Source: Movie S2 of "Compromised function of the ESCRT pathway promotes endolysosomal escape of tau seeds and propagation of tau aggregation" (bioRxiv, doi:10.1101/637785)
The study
The authors use CRISPR interference (CRISPRi) to silence genes in cultured human HEK293T cells, add pre-formed fibrils ("seeds") of the protein tau to the medium, and test which genes affect how the cells' own fluorescent tau reporter responds.

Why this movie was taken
To follow added fibrils and the reporter in the same living cells. The cells carry an sgRNA that silences CHMP6, a component of the ESCRT-III membrane-remodelling complex; a companion movie shows cells with a non-targeting control sgRNA. Green: tau.K18(LM)-Clover2, a tau repeat-domain reporter made in the cytosol, which can be diffuse or in aggregates. Red: tau fibrils labelled with Alexa Fluor 555, added to the medium just before imaging. Single panel, two colours merged, one frame every 20 min; the printed clock runs from 00:00 to 22:20 h. No scale is given. The frames do not name the sgRNA; it is taken from the caption number and text.

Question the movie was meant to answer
Where are the added fibrils over time, and does the distribution of the green reporter change, and if so when and where?

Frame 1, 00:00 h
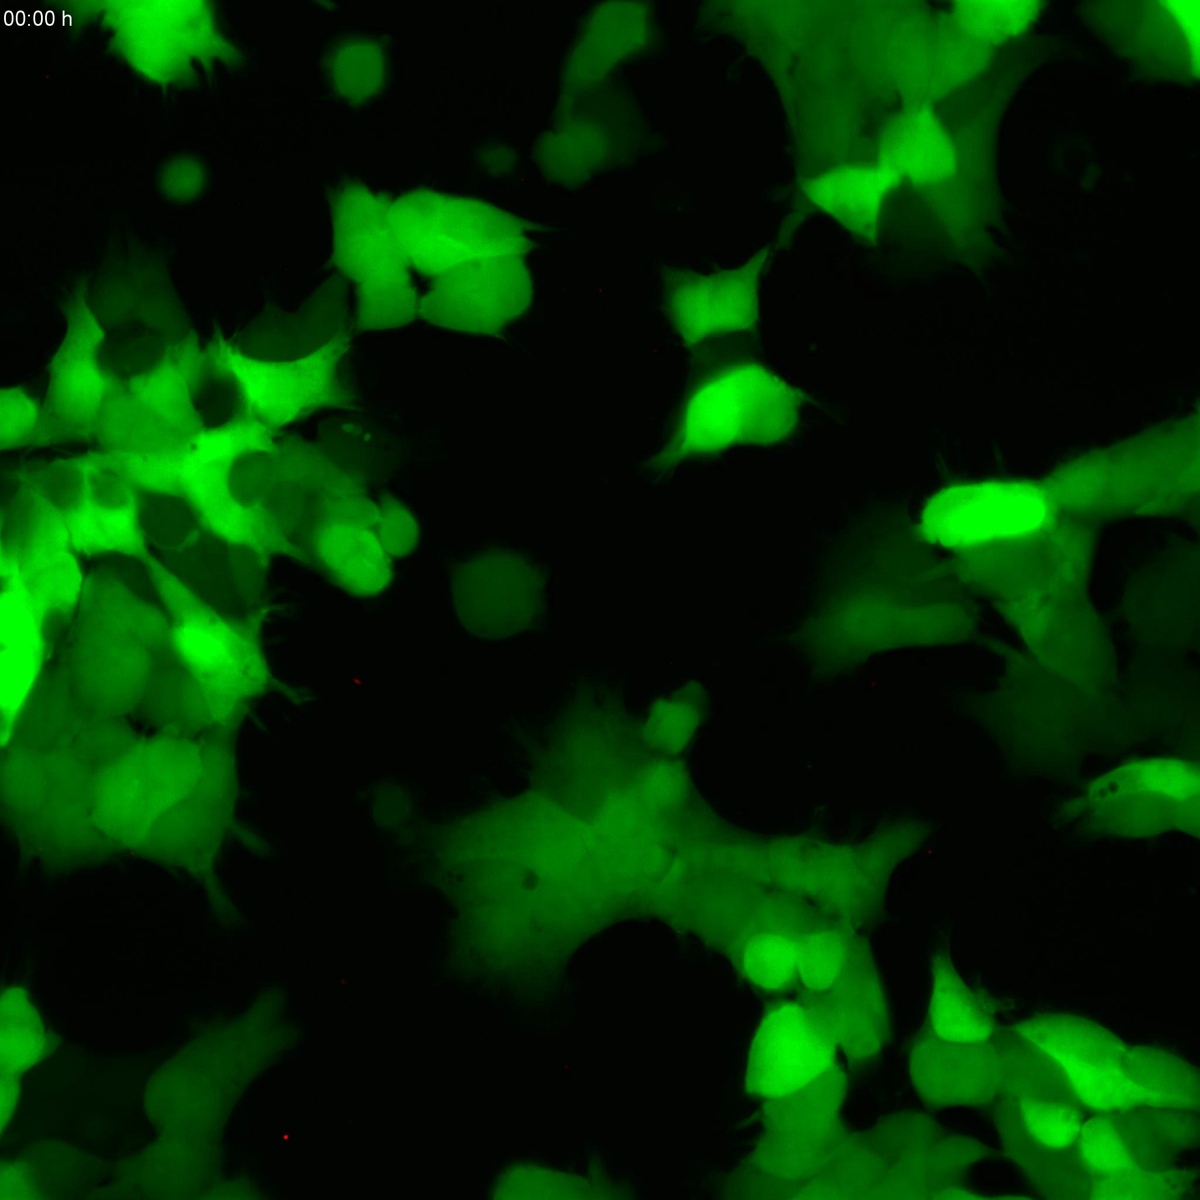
These HEK293T cells make a tau repeat-domain reporter, tau.K18(LM)-Clover2, in the cytosol, and tau fibrils have just been added outside them. The two pools are separated by membrane. From other work, cells take up tau fibrils largely by endocytosis and carry them toward lysosomes; a fibril that reaches the cytosol can template soluble tau into aggregates, concentrating a diffuse reporter into bright foci. ESCRT-III helps sort cargo into vesicles inside endosomes and repair damaged endolysosomal membranes. CHMP6 links ESCRT-II to ESCRT-III assembly, so silencing it probes whether this machinery affects how readily seeds reach cytosolic tau.

At the start, the reporter is overwhelmingly soluble: it fills cell bodies and fine protrusions smoothly, and the large differences between neighbours probably reflect expression level and cell thickness. Small dark holes in some cells are probably vacuoles or other organelles that exclude it. One dim cell at the edge of the large left-hand island already holds a few bright puncta; so soon after addition, these probably predate the seeds, and could be aggregates or reporter trapped in vesicles. The few detectable fibrils are tiny specks, the clearest lying in cell-free gaps, so there is no clear sign of uptake yet, although the bright reporter could hide faint fibrils over cells.

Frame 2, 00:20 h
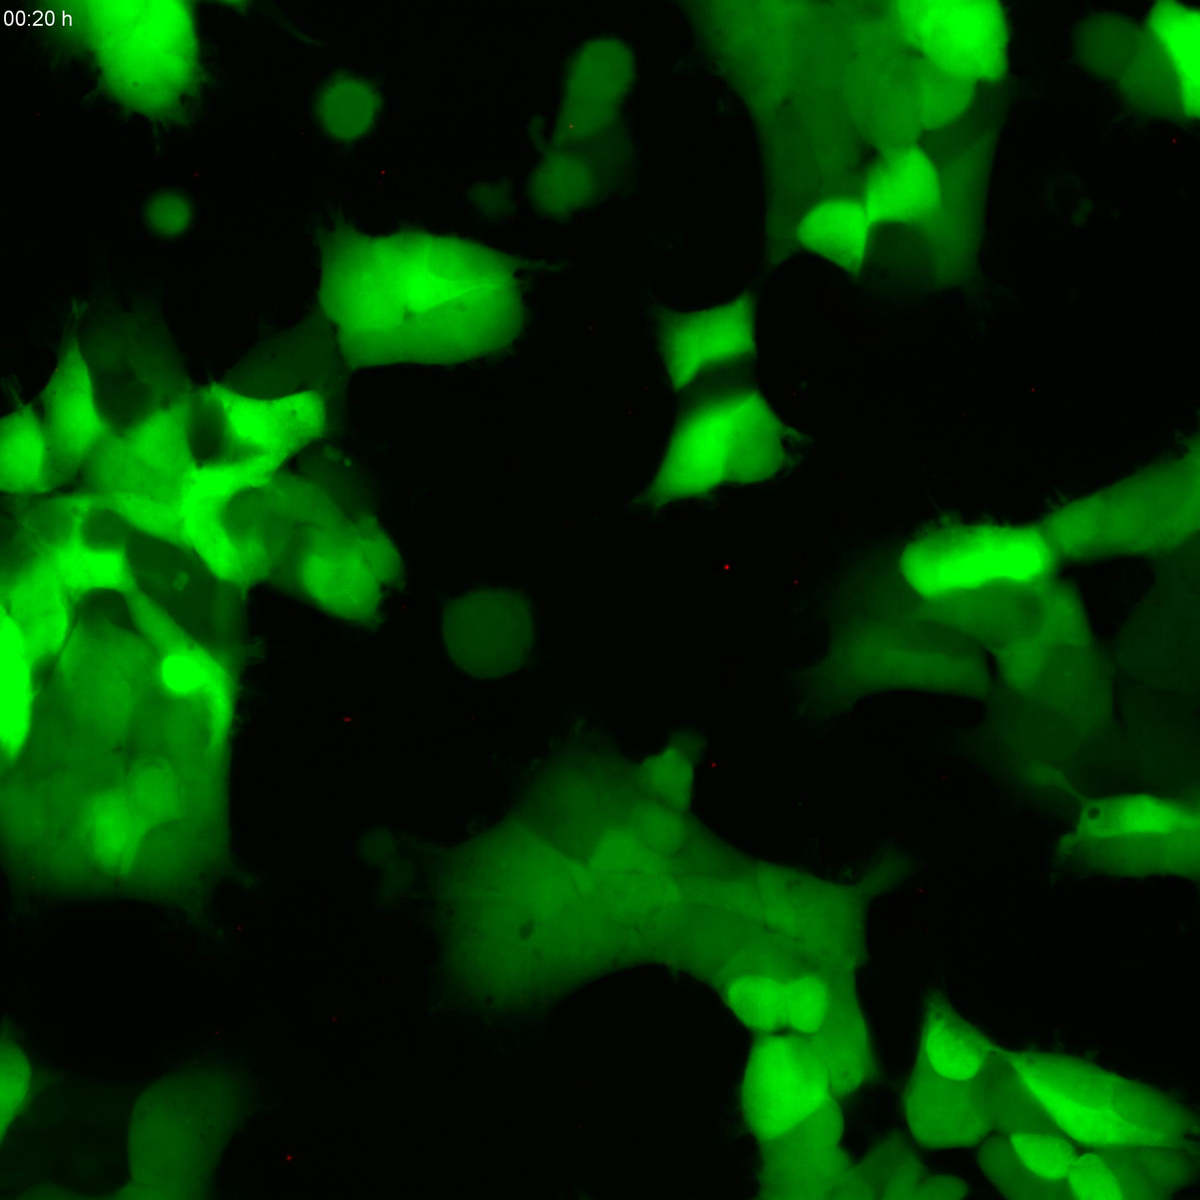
The tau reporter stays soluble over these first 20 minutes: it still fills the cells smoothly, with no clear new foci. The puncta in the dim cell at the left island's edge persist almost unchanged, which favours structures that predate the seeds over a response to them.

More fibril specks are detectable, mostly in cell-free gaps. This probably reflects fibrils settling from the medium, though a small focus change could also bring more into view. One speck beside the left island kept its place relative to nearby cells as the whole field shifted, so it is probably stuck to the dish. One or two specks lie against or over cell edges, but that does not establish uptake.

The cells themselves are remodelling. The cluster of four near the island has closed its gaps and drawn into a compact, overlapping group, and a bright cell in the island has contracted into a rounder body. These look like ordinary adhesion and shape changes; concentrated cytoplasm in the rounder cell should not be mistaken for aggregated tau.

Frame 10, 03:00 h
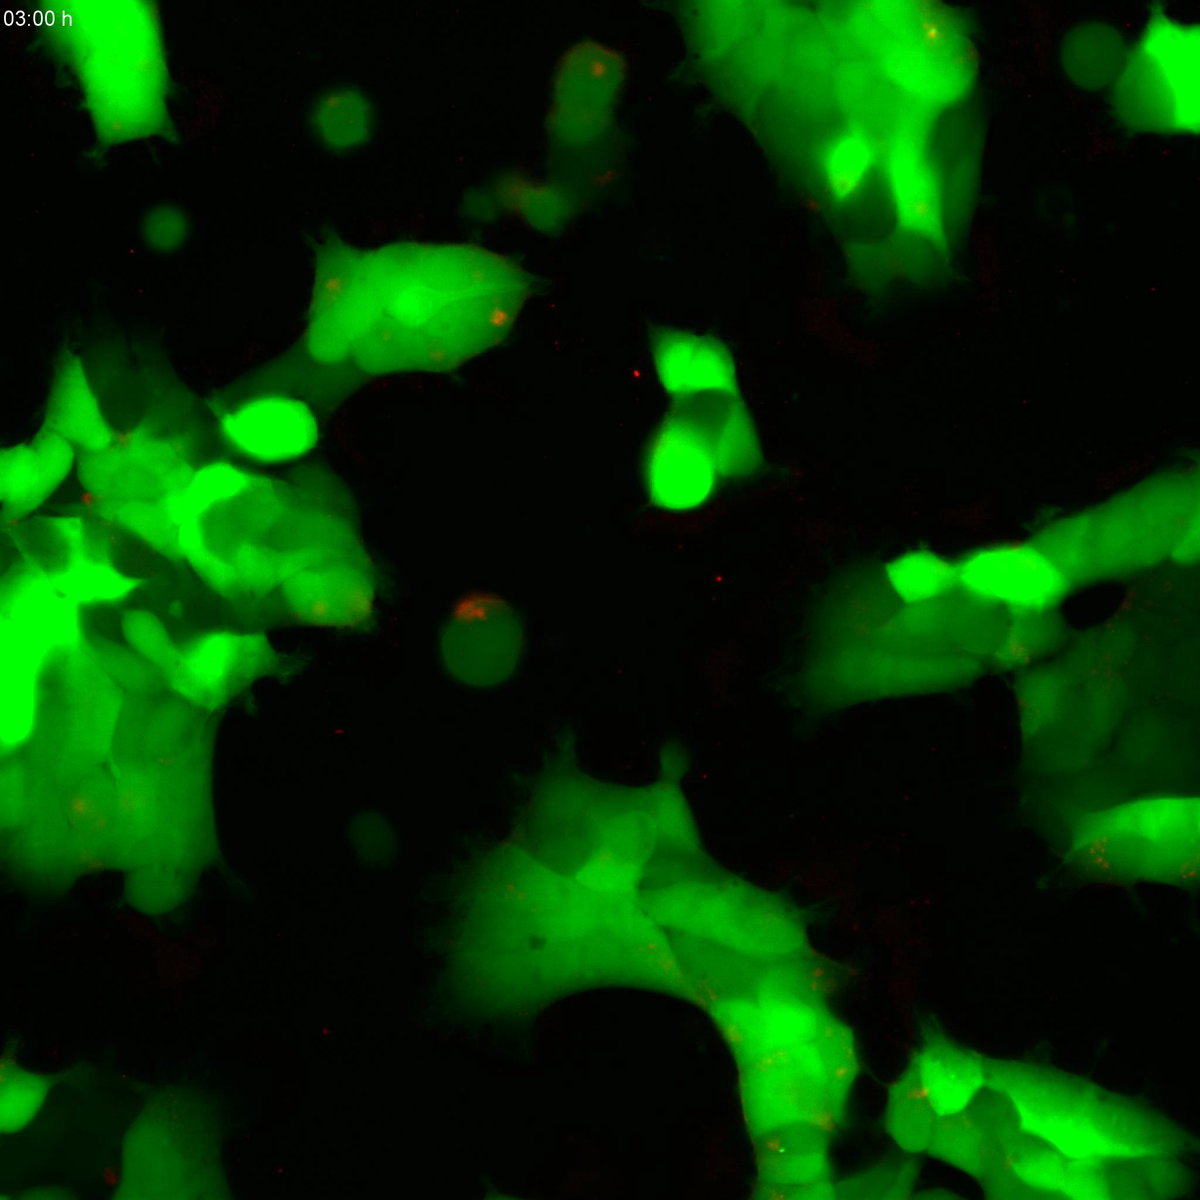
The cells are now gathering fibrils from the medium, while their cytosolic tau reporter stays soluble. The lone round cell shows this first: a fibril patch at one edge, barely there at 00:40 h and clear by 01:00 h, grows into a dense cap by 03:00 h. From about 01:40 h, fibril puncta also multiply over many cells in the islands and chains, while the gaps between cells keep only sparse specks. That preference suggests binding and probably endocytosis rather than simple settling; in other work, heparan sulfate proteoglycans capture tau at the surface. The cap could be surface-bound fibrils swept together or a cluster of endosomes, and this view cannot separate the two.

The reporter remains smooth even in cells carrying fibrils, so cell association has not yet produced widespread aggregation. One tiny bright spot in the lower chain, beside fibril signal, is a candidate focus to follow. A bright cell in the left island rounds up, possibly for mitosis, which concentrates its soluble reporter.

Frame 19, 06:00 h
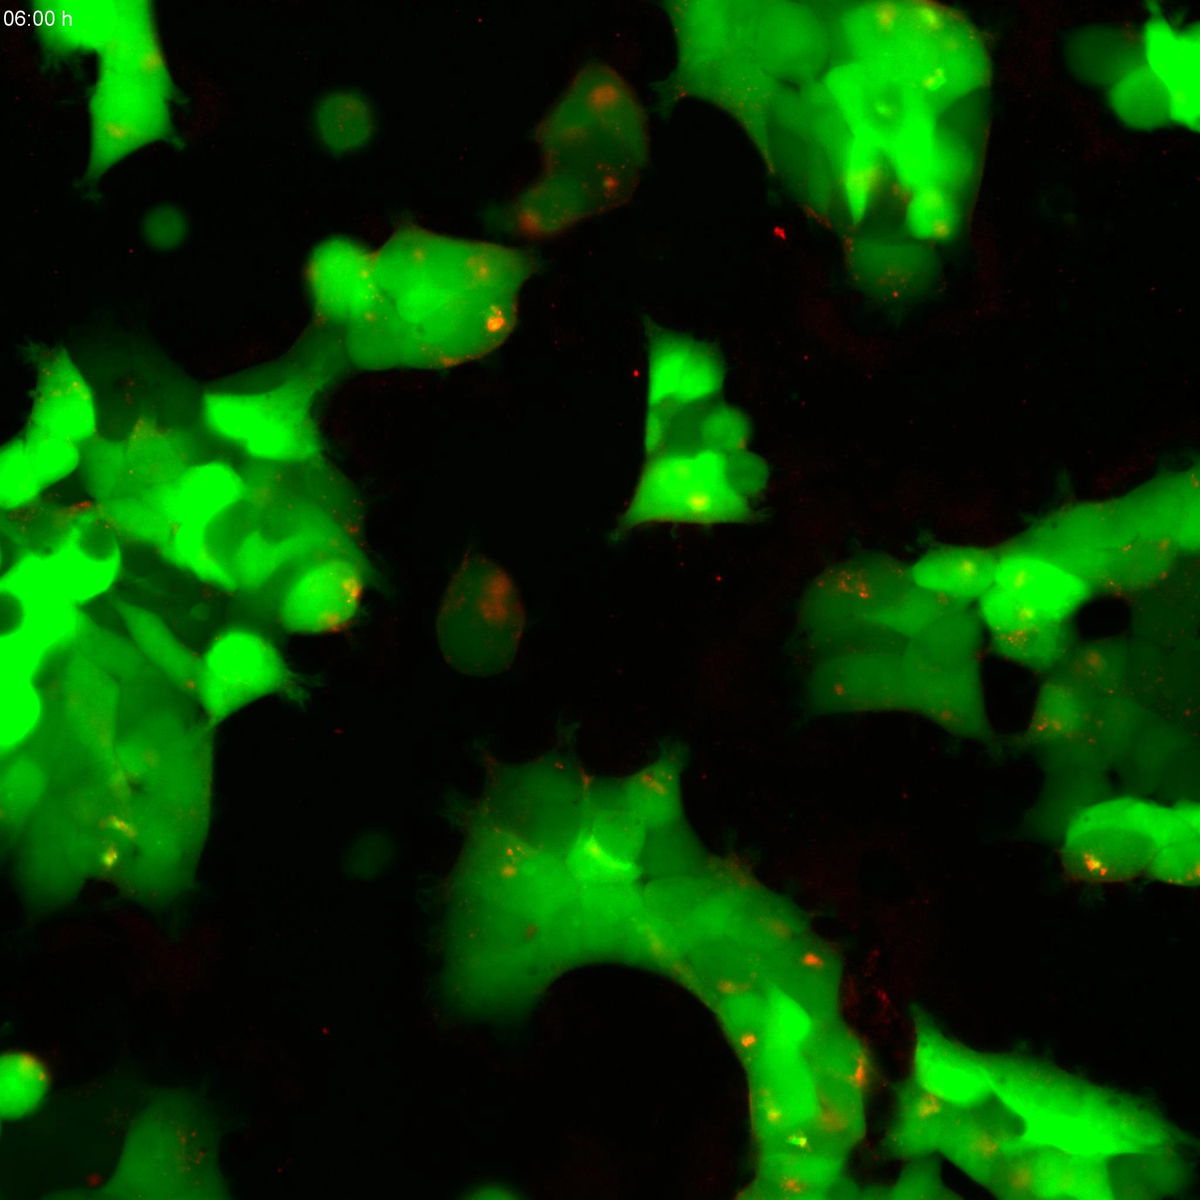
The cells are now concentrating the fibrils they gathered: scattered puncta give way to fewer, larger clusters over cell bodies, as expected if endosomes fuse and carry cargo inward, though surface clumping could contribute. In the lone round cell, the edge cap breaks up and extends over the body as the cell begins to spread, which favours uptake without proving it.

The first probable reporter changes appear where fibrils cluster. The candidate focus in the lower chain persists and enlarges, and compact reporter-bright foci emerge with fibrils near the lower edge of the left island from about 04:40 h. In a brighter cell farther along the lower chain, the reporter also gathers from 04:40 h into an uneven band that is dense by 06:00 h, with only modest fibril signal beside it. These may be early seeded aggregates, but reporter trapped in vesicles or bleed-through between channels could also contribute to the smaller foci; elsewhere the reporter stays mostly diffuse.

Division continues. The rounded left-island cell had split in two by 03:20 h, supporting mitosis. A dim, fibril-carrying cell in the right-hand chain rounds by 04:20 h, splits near 05:20 h and re-spreads, keeping its puncta and smooth reporter.

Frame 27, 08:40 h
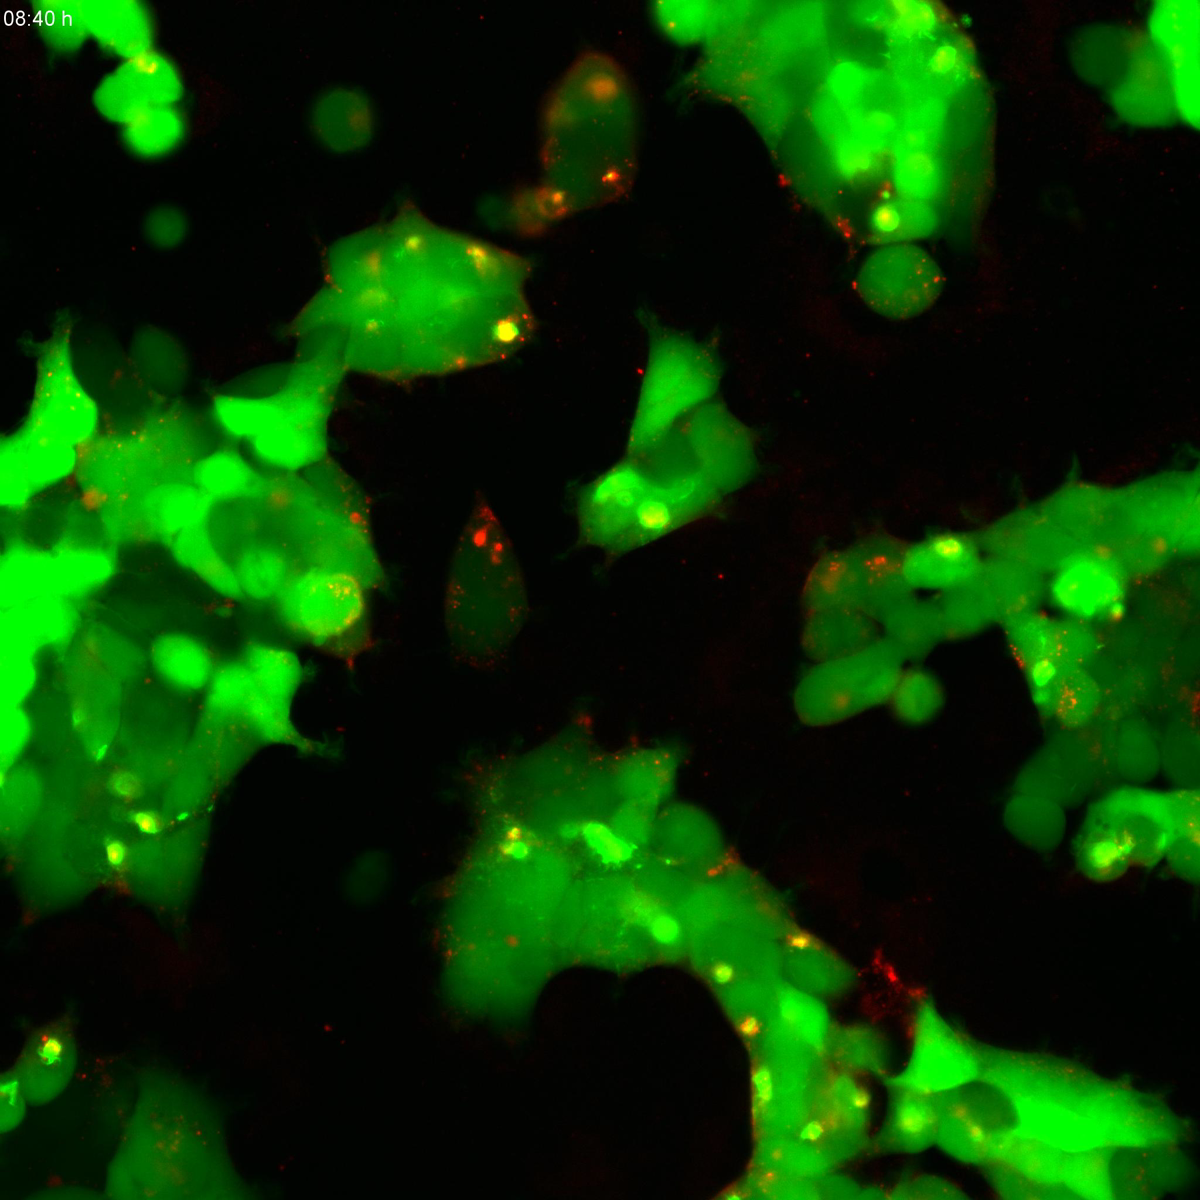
Cytosolic tau is now being recruited into inclusions in many cells, the clearest sign of seeding so far. In the island above the lone cell, a cluster rich in fibrils at the right edge gains reporter until it becomes a compact focus where both signals overlap. The small cluster and the lower chain make similar foci, some with little visible fibril signal by 08:20 h, as expected if a small seed templates much more reporter. Diffuse reporter persists around them, so conversion is partial.

The lone cell's fibrils condense into a few intense puncta without matching reporter foci. This argues against fibril bleed-through as the source of the new foci, and suggests that uptake alone is not enough: its seeds may remain enclosed, or its low reporter level may limit aggregation.

From about 07:00 h, several neighbouring cells in the right-hand chain retract and round. Some may be dividing, but their grouping also fits loss of adhesion or stress; their mostly smooth reporter gives no clear link to aggregation.

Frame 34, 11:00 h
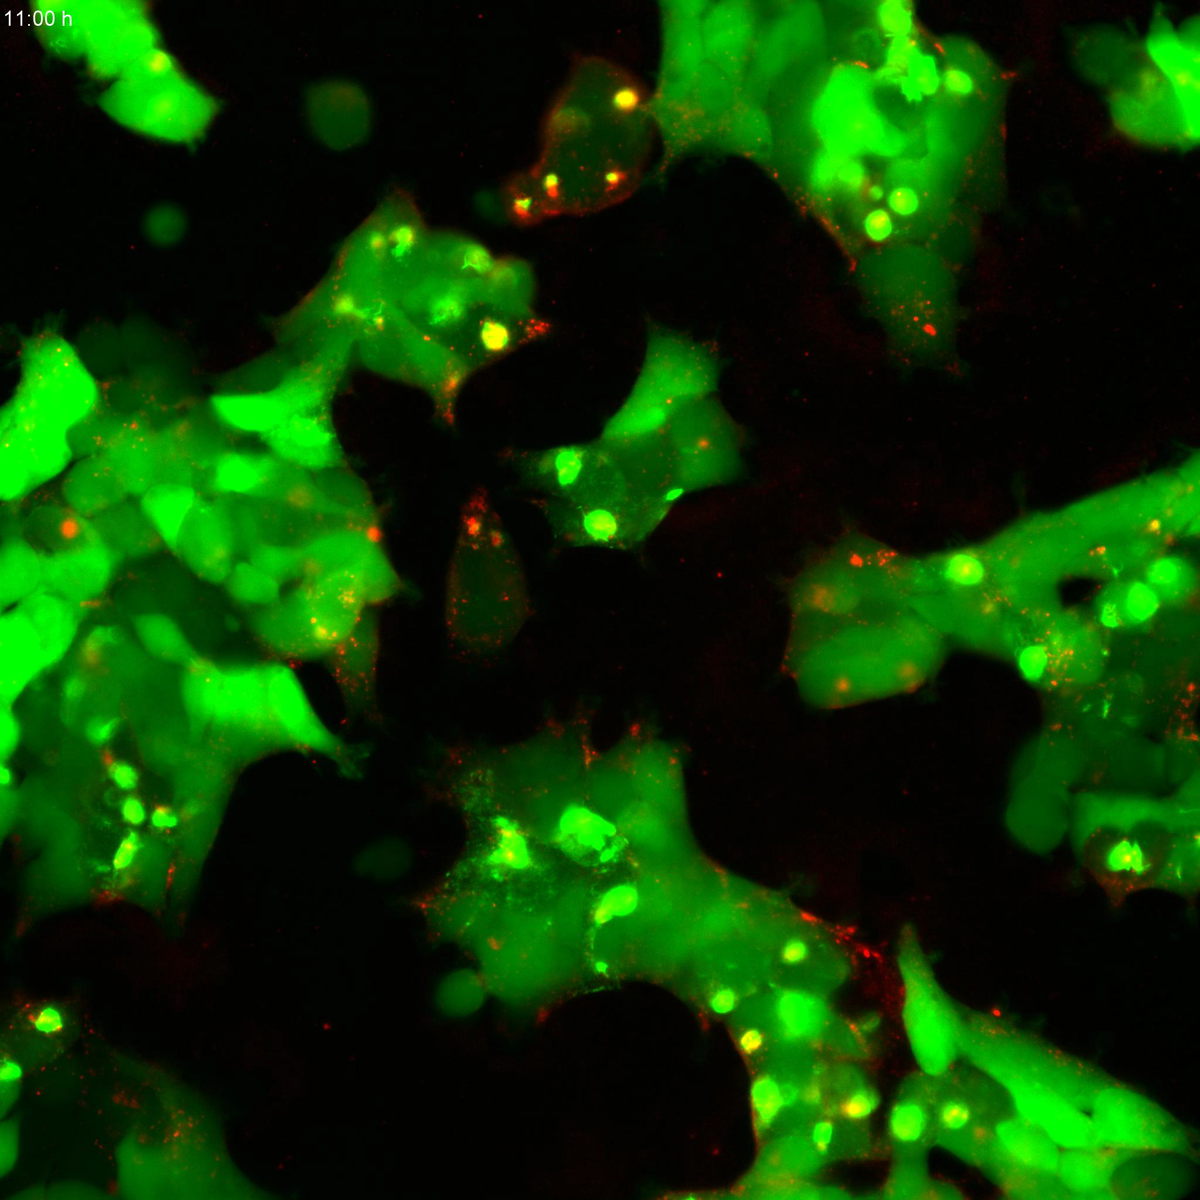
Inclusion growth is now draining the soluble tau pool. In the small cluster, one cell's cytoplasm dims steadily from 08:40 h as its two compact inclusions brighten; a cell at the far edge of the right-hand group likewise surrounds a bright, fibril-positive core with dim cytoplasm. This fits templated recruitment outpacing reporter synthesis, though spreading of the cells could add to the dimming. Inclusions also enlarge in the lower chain, and fine specks around one of them may be newly seeded or fragmented aggregates. Many other cells remain diffuse.

Aggregation also reaches the dimmest cells. In the dim cell beside the upper island, fibril clusters become compact double-positive foci, and in the lone cell reporter gathers on the fibril cluster from about 10:00–10:20 h, reaching about four times the cytoplasm level by 10:40 h. Low expression therefore does not prevent recruitment, and the lone cell was delayed rather than resistant. Late seed escape, or slow growth from a small tau pool, could explain the lag.

Cells that already hold aggregates can divide. In the upper island, a cell carrying fibril clusters rounds by 09:40 h, shows thread-like reporter aggregates, and is two adjoining bodies by 10:40 h, the threads clearest in one. The rounded cells of the right-hand chain re-spread by about 10:00 h, so their rounding was reversible, which favours division or transient detachment over death.

